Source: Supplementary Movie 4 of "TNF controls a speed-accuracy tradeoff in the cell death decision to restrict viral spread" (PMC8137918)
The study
The authors combine live imaging of cultured cells and mouse corneas with mathematical modelling to study how the cytokine TNF, secreted by macrophages, affects cell death decisions during infection with Herpes Simplex Virus-1 (HSV-1).

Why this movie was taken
It is the no-macrophage condition in a set of movies; the others add naive, activated or activated TNF-knockout mouse macrophages to the culture. Here NIH 3T3 mouse fibroblasts alone were given HSV-1 at a multiplicity of infection of 1 and filmed by epifluorescence for about 3 days. Left panel: cell nuclei in cyan (probably the dye Hoechst 33342, which brightens sharply when a nucleus condenses) and HSV-1 in purple (virus carrying a fluorescently tagged capsid protein, VP26). Right panel: the same field as a map colour-coded by time of infection; darker colours mean earlier, lighter colours later, black means no infection. The printed clock runs from 0.0 to 67.0 h, about 0.5 h per movie frame; whether 0.0 h is the moment virus was added is not stated. Scale bar 100 µm.

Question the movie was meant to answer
When and where does viral signal appear in fibroblasts cultured without macrophages, and what happens to the cells over time?

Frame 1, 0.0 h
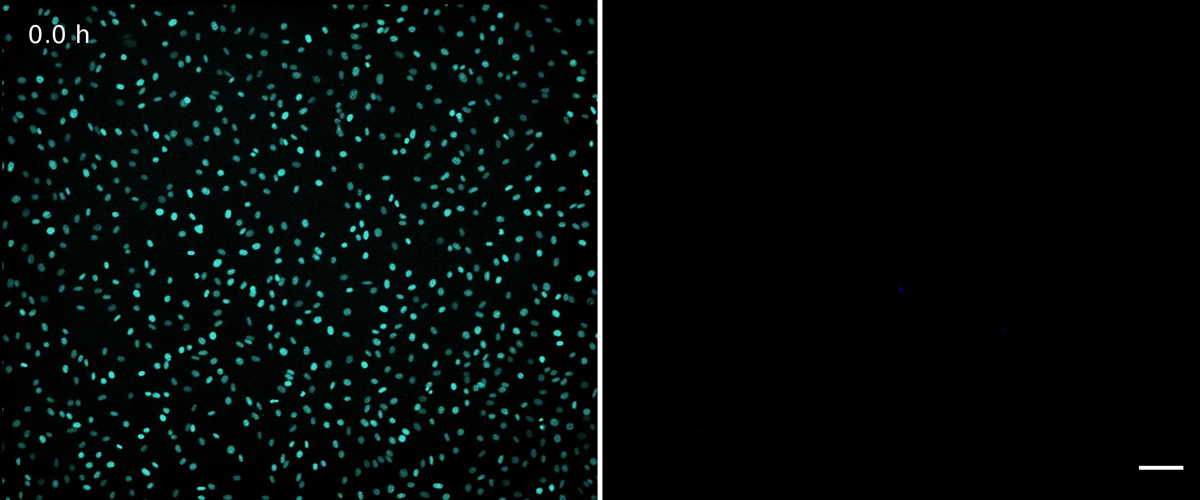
The fibroblasts form a healthy-looking, near-continuous layer that shows almost no viral late-protein expression yet. Their nuclei are smooth ovals, spread evenly and separately, and their moderate differences in DNA-dye brightness probably reflect DNA content, chromatin compaction and dye uptake. Few, if any, look shrunken and intensely bright as dying nuclei would.

HSV-1 enters such cells by membrane fusion, travels along microtubules to the nucleus and releases its DNA there. Viral genes then switch on in sequence. VP26, a small protein on the outside of the capsid, is made late, and capsids assemble in the nucleus, so its tag reports productive infection rather than entry. In permissive cells this usually takes several hours. At one infectious unit per cell, chance alone would leave roughly a third of cells without virus at first. Others may receive virus and abort it: in human fibroblasts given two infectious units per cell, only about half began viral gene expression (PMC6570482). Spread between neighbours could therefore matter.

Two adjoining nuclei in the upper half already carry faint VP26, although the infection map does not yet score them. If they are truly infected, infection began before the clock started. The map's three tiny, earliest-coded specks lie on no clearly VP26-positive nucleus, so they are probably debris or background. With no macrophages to supply TNF, the movie will test how far infection proceeds, and whether infected or bystander fibroblasts die.

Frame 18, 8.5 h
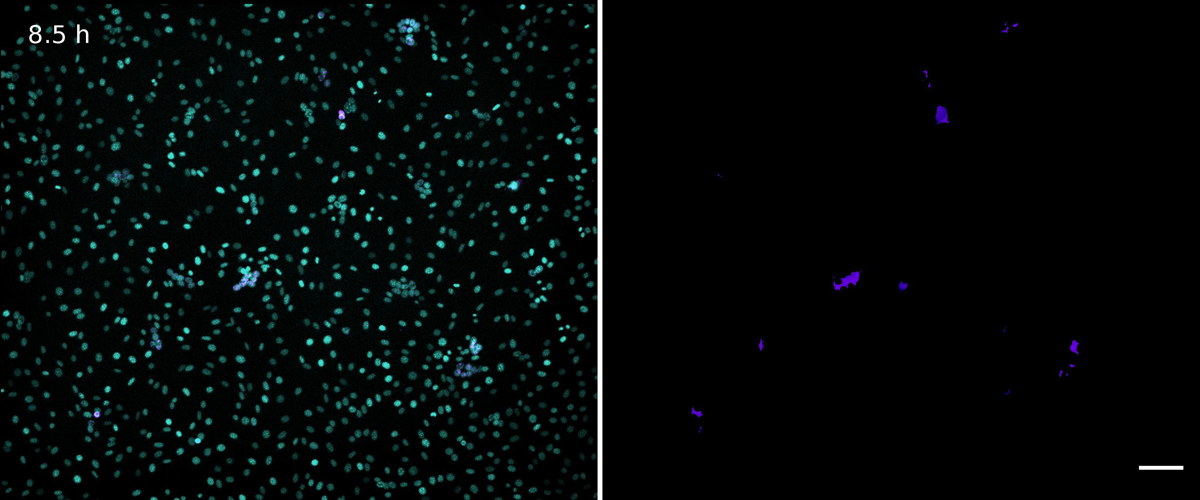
Infection has become focal, and the fibroblasts around several foci seem to be fusing into syncytia. Nuclei that were evenly spread have gathered into about ten tight clusters. In the central focus they draw together by 3 to 4 h; VP26 rises above background at about 4.5 h, is clear by 6 to 7 h, and appears in several adjacent nuclei almost together. That fits a shared cytoplasm supplying capsid protein to many nuclei. HSV-1 fuses cells through surface glycoproteins (gD, gH/gL and gB), and microtubule motors probably gather the nuclei. Wild-type HSV-1 usually fuses cells little, whereas syncytial mutations, for example in gB or gK, cause extensive fusion (PMC2453120), so this virus may be unusually fusogenic. Without a membrane marker, crowding of separate cells remains possible.

VP26 therefore lags behind the first visible effects of infection by an hour or more. The upper pair of nuclei that was faintly positive at 0.0 h brightens steadily and merges into one compact, VP26-rich body by 6 h, the first collapse and probably the first death.

Only about 2% of nuclei are VP26-positive, far fewer than one infectious unit per cell would predict, so most cells have aborted infection, are slow, or were not infected. There is no widespread death. Some small, bright nuclei are paired chromosome plates, so part of the layer is still dividing.

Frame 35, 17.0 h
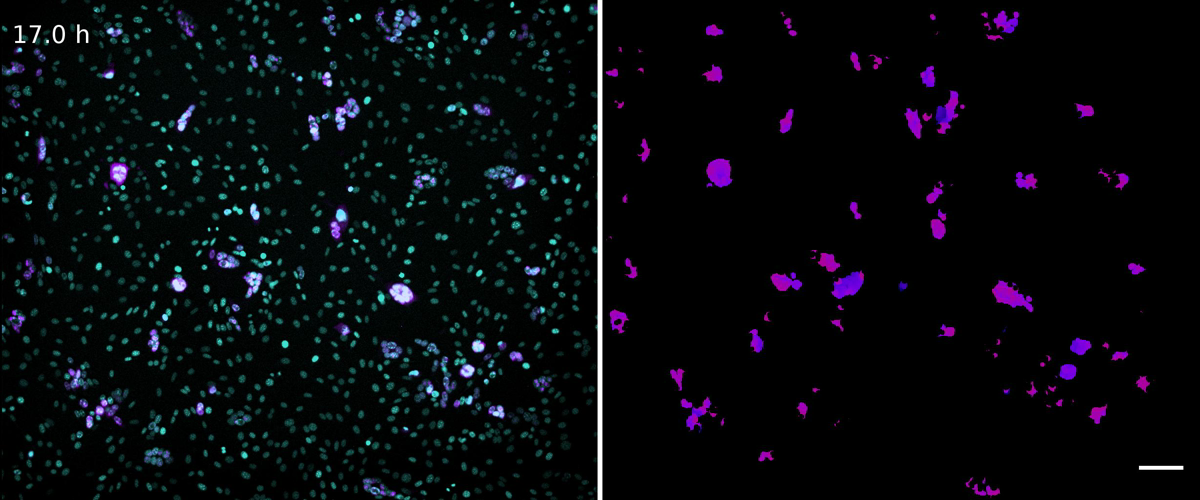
Infection has moved from a few foci to dozens, and the oldest syncytia are now collapsing. About 15% of nuclei are VP26-positive, in foci throughout the layer, many far from earlier ones. Foci that emerged by about 13 h are probably slower first-round infections, as a second cycle had little time to finish; later ones beside old foci could reflect local spread.

Several nuclear clusters that were VP26-negative or faint at 8.5 h turn positive by 10 to 11.5 h, strengthening the idea that clustering precedes late expression. Two lower foci then contract into compact, bright masses by 13 h. The large ring-shaped cluster at upper left keeps its open form until 15.5 h and has contracted by 17 h, with VP26 around its nuclei, presumably in shared cytoplasm. The largest syncytium, a double row of nuclei right of centre, rounds up into one bright mass within about an hour, between 16 and 17 h. Such speed suggests cytoskeletal collapse and perhaps death, though tight packing of nuclei also raises dye brightness.

The map retains past infected area, so it does not show this shrinkage. Most surrounding nuclei remain dispersed and VP26-negative, without widespread condensation.

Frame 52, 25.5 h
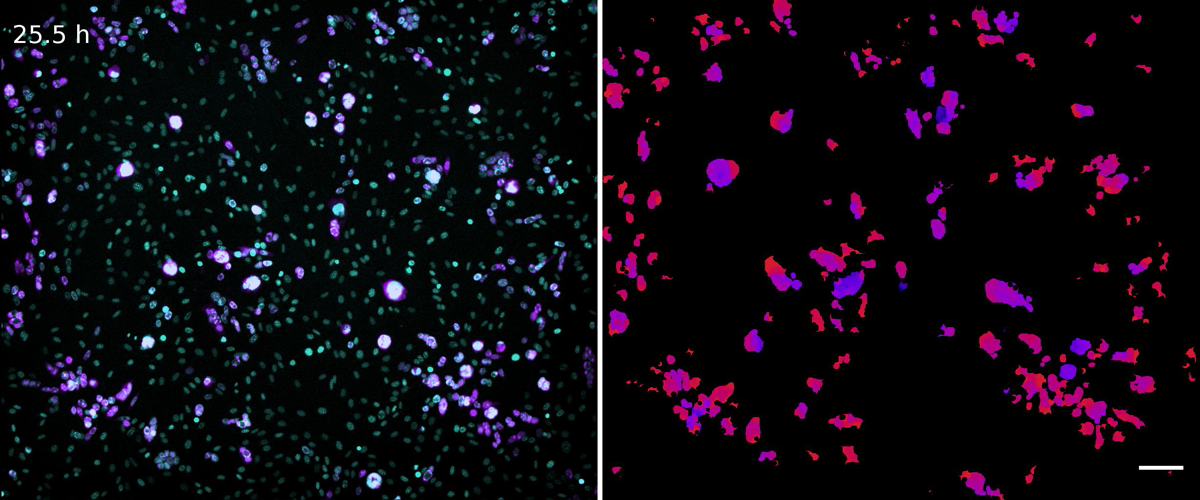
Infection has entered a phase of local spread, probably the second round of replication. VP26-positive fibroblasts appear as satellites around the two lower foci that contracted by 13 h: a scatter of small patches at 17 to 18.5 h, filling in and extending outward to 25.5 h. The lag of several hours fits progeny virus being released or passed to neighbours, then completing its own late expression. Many satellite nuclei are separate rather than gathered, so fusion alone does not explain the spread. Similar patches grow in the lower left, around the central foci and along the left edge, where sources may lie out of view.

Not every focus seeds its surroundings: the large collapsed syncytium right of centre has almost no satellites, perhaps because it released little virus or its neighbours resist infection.

Meanwhile more clusters contract into compact, bright masses, including one at the bottom by 20 h, while some upper clusters stay open. VP26-negative nuclei remain widespread and mostly uncondensed, so there is no sign of mass bystander death.

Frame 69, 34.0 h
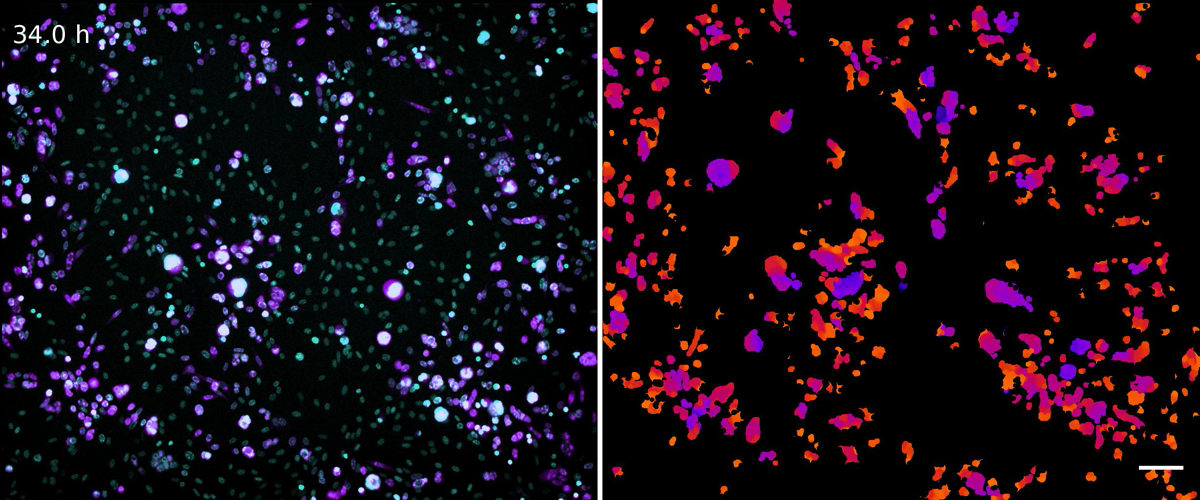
Infection keeps spreading locally at a steady pace, as satellite fibroblasts probably become sources in turn. VP26-positive nuclei rise from about 31% to about 51%, gaining some 20 to 25 per hour in this field, much as in the previous interval, with no distinct burst. Sources multiply without the rate rising in proportion, probably because foci infect mainly the uninfected cells at their edges. New positives are densest around the central foci, through both lower territories and along the left and right sides. Most are single, so virus transfer probably outweighs fusion.

Some old collapsed syncytia, including the large one at upper left and one in the lower-right territory, now show strong DNA dye but less VP26. In the upper-left mass more than half of the VP26 signal goes between 33.5 and 34 h while the dye stays. A sudden leak of capsid protein through ruptured membranes fits this better than slow decay, and suggests lytic death. The central masses still hold VP26, and the mass right of centre keeps its VP26 rim and has few satellites.

Some of the map's growth beside old masses reflects their drift. Broad VP26-negative areas persist with dispersed, mostly uncondensed nuclei. Most dye-bright nuclei are VP26-positive, so dying still concentrates in infected cells.

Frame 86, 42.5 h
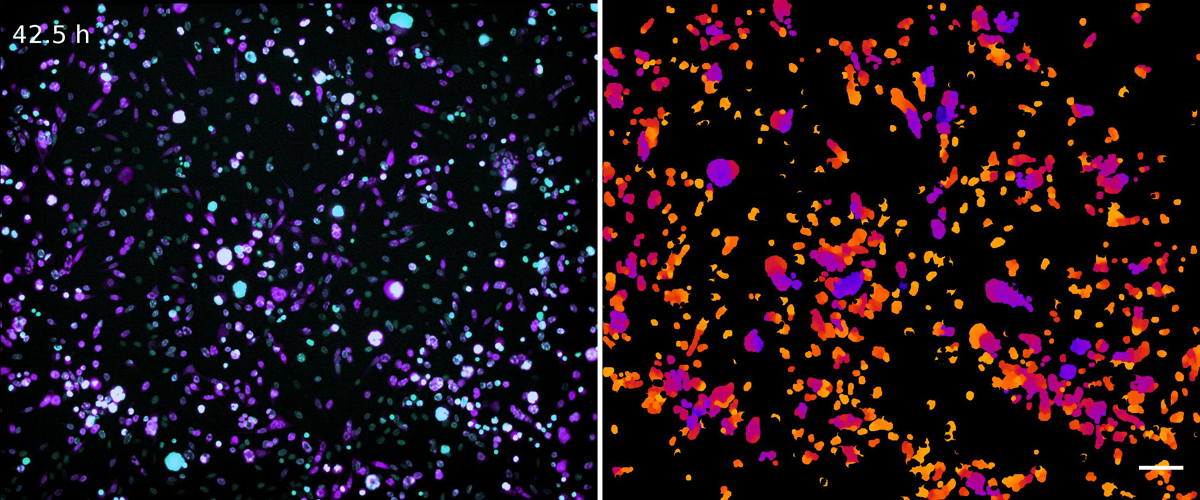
Infection speeds up and moves off the old foci into the gaps between them. VP26-positive nuclei rise from about half to nearly four fifths, fastest between about 36 and 42 h, when the field gains roughly 30 to 37 per hour against 20 to 25 before. More cells are now releasing virus, and another replication round may contribute. Most newly positive fibroblasts are single and separated from older ones, some spindle-shaped, which favours virus carried in the medium or by moving cells over fusion. Even around the mass right of centre, which had few satellites, about 20 of 35 neighbouring nuclei are now positive, against about 5 at 31.5 h, so those cells were reached late rather than protected.

The old syncytia continue to die. The upper-left mass loses its strong DNA-dye signal between 35.5 and 36.5 h, leaving a faint VP26 remnant, so it probably disintegrated after its earlier leak. A mass left of centre breaks up at about the same time, and the central one loses VP26 after about 40 h while keeping dye. Two open clusters, at the top and lower left, contract by 39.5 h into masses rich in dye but poor in VP26. The lower-left one had shown little VP26, so low VP26 in a collapsed mass need not always mean leakage. VP26-negative nuclei that remain are mostly uncondensed, so bystander death is not evident.

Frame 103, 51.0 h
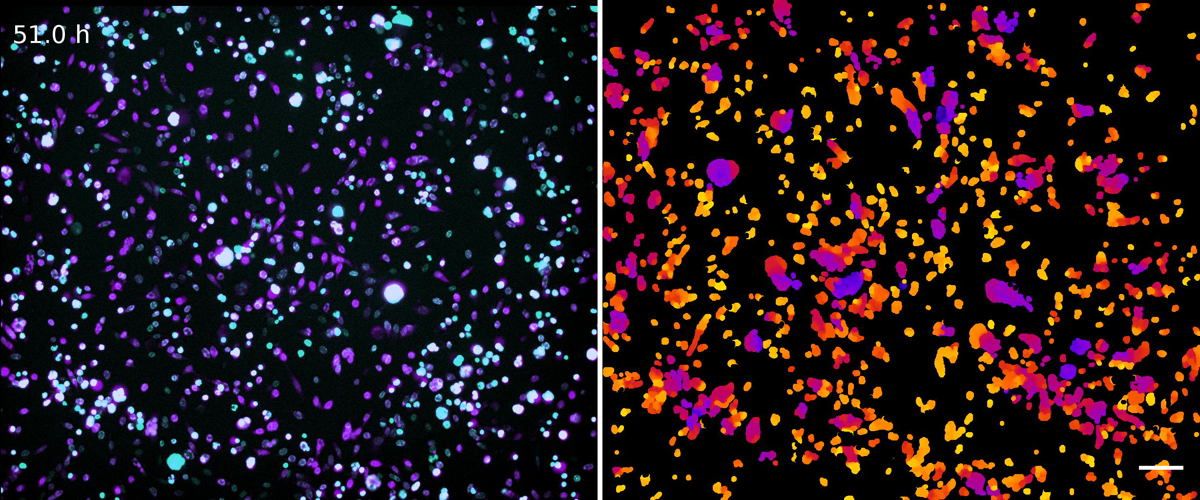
Infection is running out of susceptible fibroblasts, and many singly infected cells, not only syncytia, now appear to be dying. VP26-positive nuclei rise only from about 78% to 88%; the gain slows from about 43 h and is nearly flat after 46.5 h, while uncondensed VP26-negative nuclei fall from about 180 to 65 in the field. Many new patches start as crescents and fill into ovals within a few hours, consistent with VP26 building up in nuclei, where capsids assemble. Nearly all neighbours of the mass right of centre are now positive. The dark pocket above and right of it holds only about five nuclei, under half the field's density, so it looks empty mainly because cells are scarce there.

Dye-bright nuclei increase by about 60%, and condensation now outpaces new infection. They multiply in the lower territories, infected longest, and about nine in ten carry VP26. Some in the upper right have strong dye but little VP26, so bystander death, death before late expression or leakage could each explain that minority.

An open cluster at upper right collapses into a compact mass between 48 and 49.5 h. The central mass, which had already lost its VP26, fades away from about 44 h, and another near the centre breaks into fragments at about 46.5 to 47.5 h.

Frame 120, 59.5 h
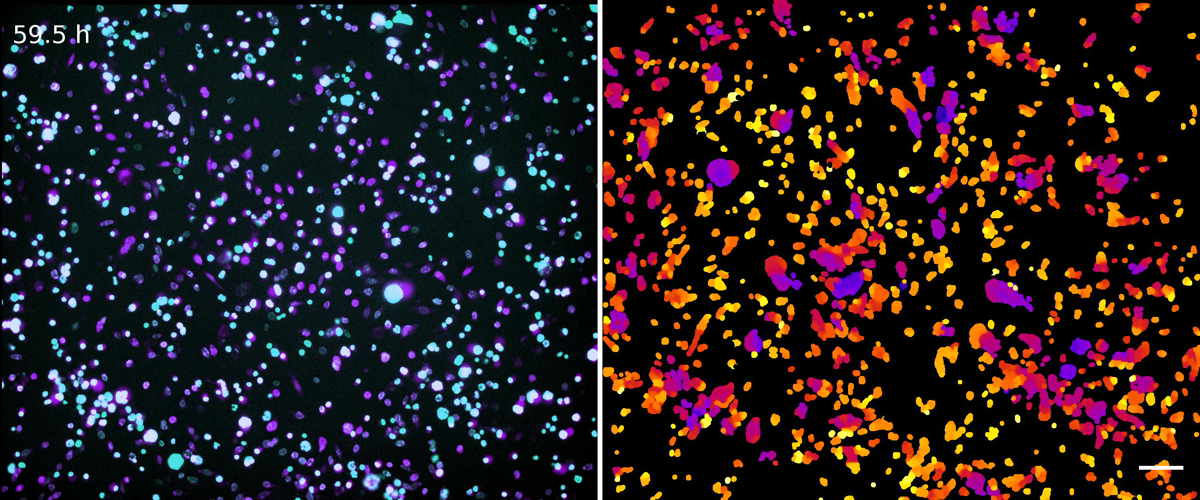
Cell death now dominates, with little new infection. Dye-bright nuclei rise from about 45% to 62% of those left, while the VP26-positive number stops rising and slips. Across the layer, VP26-positive fibroblasts that were oval or spindle-shaped give way to small, round nuclei with intense DNA dye, including a group of separate cells beside the lower-left territory that condenses mainly from about 55 to 58 h. Many of these have a VP26-rich cap to one side, so the dying cell seems to separate condensed DNA from its remaining capsid protein. Diffuse dye signal between nuclei keeps climbing, which would fit DNA released by lysed cells, though out-of-focus light may add to it. The map gains only scattered late patches, many small and round; some may be dying or drifting cells crossing the detection threshold rather than new infections.

Two smaller syncytia on the left, still open at 51 h, contract into compact masses between about 52 and 55 h. The old mass left of centre loses VP26 at about 56.5 h while keeping DNA dye, then nearly vanishes by 59.5 h. That order again supports leakage before disintegration. In the mass right of centre, VP26 shifts to one side of the DNA, resembling the caps on single dying cells. Bystander death remains unresolved but can account for only a few cells, since dye-rich, VP26-poor nuclei number about 60 in the field and some could be arrested early or leaky.

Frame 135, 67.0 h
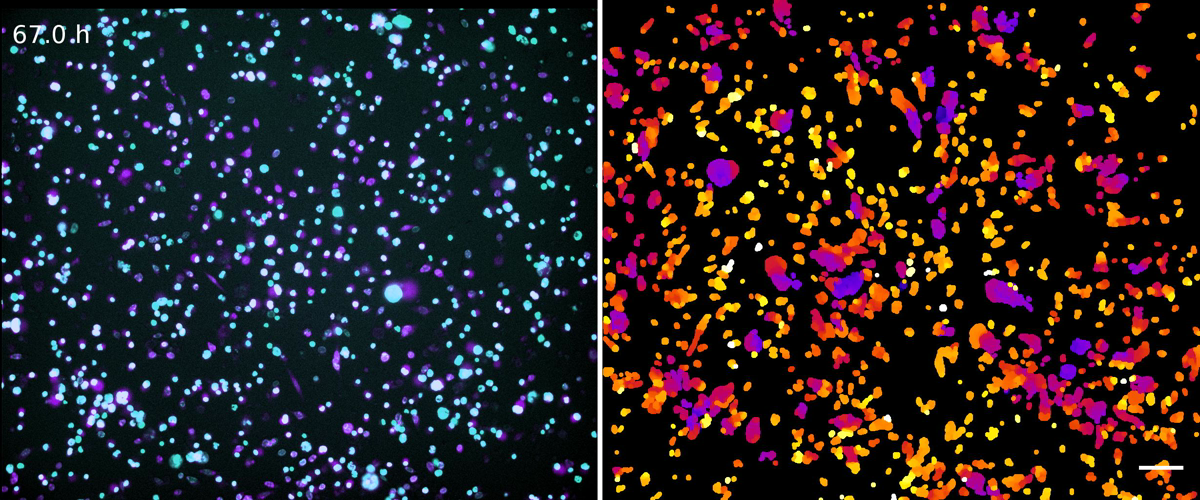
Infection is nearing its end because few susceptible fibroblasts remain, while those already infected keep dying. The map gains only a few small, round, last-coded patches, and more oval VP26-rich nuclei shrink into small, dye-bright ones, which now make up about 70% of those left. The nuclear count has fallen about a fifth from its early peak, so some cells have broken up or detached. A small VP26-positive cluster left of centre condenses between 64 and 66 h.

Three old masses, two in the lower left and one at upper right, lose VP26 while keeping DNA dye, then break up or detach within hours. This strengthens the case for membrane leakage before disintegration, probably releasing virus too. The mass right of centre instead keeps a fading VP26 lobe beside its DNA, and many single condensed cells carry a similar cap, which favours a membrane-bounded bulge over free escape.

Nearly 30% of nuclei are not condensed, and most of these are VP26-positive, some spindle-shaped; only about one in fifteen of all remaining nuclei is both uncondensed and VP26-negative. Without macrophages, infection therefore spread from a few percent of cells to nearly all of the layer within about two days, and most infected cells then condensed. Whether the few uninfected bystanders die, and what TNF would change, this movie alone cannot show.

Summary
HSV-1 spreads through nearly the whole fibroblast layer by repeated, overlapping replication, with VP26 production, passage to new cells and host death. At 0.0 h the nuclei were evenly spread and almost all VP26-negative. By 8.5 h about ten nuclear clusters had formed, probably syncytia made by viral fusion, but only about 2% of nuclei were VP26-positive. By 17 h there were dozens of foci (15% positive), and the oldest clusters had contracted into dye-bright masses. Single VP26-positive cells then appeared around many foci, and infection grew at a nearly steady 20 to 25 nuclei per hour until about 36 h (51% positive at 34 h), without separate bursts. It was fastest from about 36 to 42 h, as gaps between foci filled, and nearly stopped after 46.5 h (88% positive at 51 h), when few VP26-negative cells were left. Progeny virus probably reached neighbours directly or through the medium; the steady growth does not resolve individual replication rounds. Condensation then outpaced new infection, and several old masses broke up or detached. At 67 h about 70% of the remaining nuclei were dye-bright, consistent with widespread death, and most of the rest were VP26-positive but uncondensed.

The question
VP26 appears first in a few scattered foci, clearly by 6 to 8.5 h and in dozens by 17 h. It then appears around many of these (25.5 and 34 h), fills most gaps by about 43 to 47 h, and adds little to 67 h. Infected fibroblasts cluster or stay single, then condense, and some disappear. The movie answers when and where clearly, although VP26 is a late marker, so entry came earlier, and the clock's relation to virus addition is unknown. It answers fate only partly: condensed nuclei suggest death but do not identify its type. Uninfected bystander death is unresolved but must be limited here, since about nine in ten dye-bright nuclei were VP26-positive at 51 h. In the companion culture with activated macrophages, VP26 stays confined to small areas and most nuclei remain uncondensed at 67 h, so the condensation here follows infection rather than the length of filming. With activated macrophages that lack TNF, infection again fills the field, which points to TNF as part of that control; one movie of each cannot prove it.

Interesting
First, nuclei gathered before VP26 was detectable, by about an hour in the central focus (3 to 4 h, against 4.5 h) and the large syncytium right of centre. Fusion may precede detectable capsid protein, or input virus may drive it: some syncytial strains fuse cells without new viral protein, at high virus dose (PMC1779275). I am fairly confident of the order, less so of fusion. A membrane marker, mixed cytoplasmic labels and gB-null virus would test it.

Second, about 2% of nuclei were VP26-positive at 8.5 h despite one infectious unit per cell, yet nearly all became positive later. Many first infections may abort, as in human fibroblasts (PMC6570482), or mouse cells may be harder to infect than the cells used to titrate the virus. Neighbours of the large collapsed mass right of centre stayed negative until about 37 h but were almost all positive by 49.5 h, so any protection was temporary. The pattern is clear, the cause speculative. An immediate-early viral reporter, an interferon reporter and local virus titration could separate these.

Third, several masses lost VP26 while keeping DNA dye, then disappeared; in one, more than half of the VP26 went within half an hour, about two hours before the dye. This suggests membrane rupture before disintegration, with good confidence for that mass. Many single dying cells, and the mass right of centre, instead kept a VP26 cap beside condensed DNA. The minority of condensed nuclei with little VP26 could be bystander death, early arrest or leakage. A membrane-impermeant dye, an immediate-early viral reporter and an uninfected control would help.

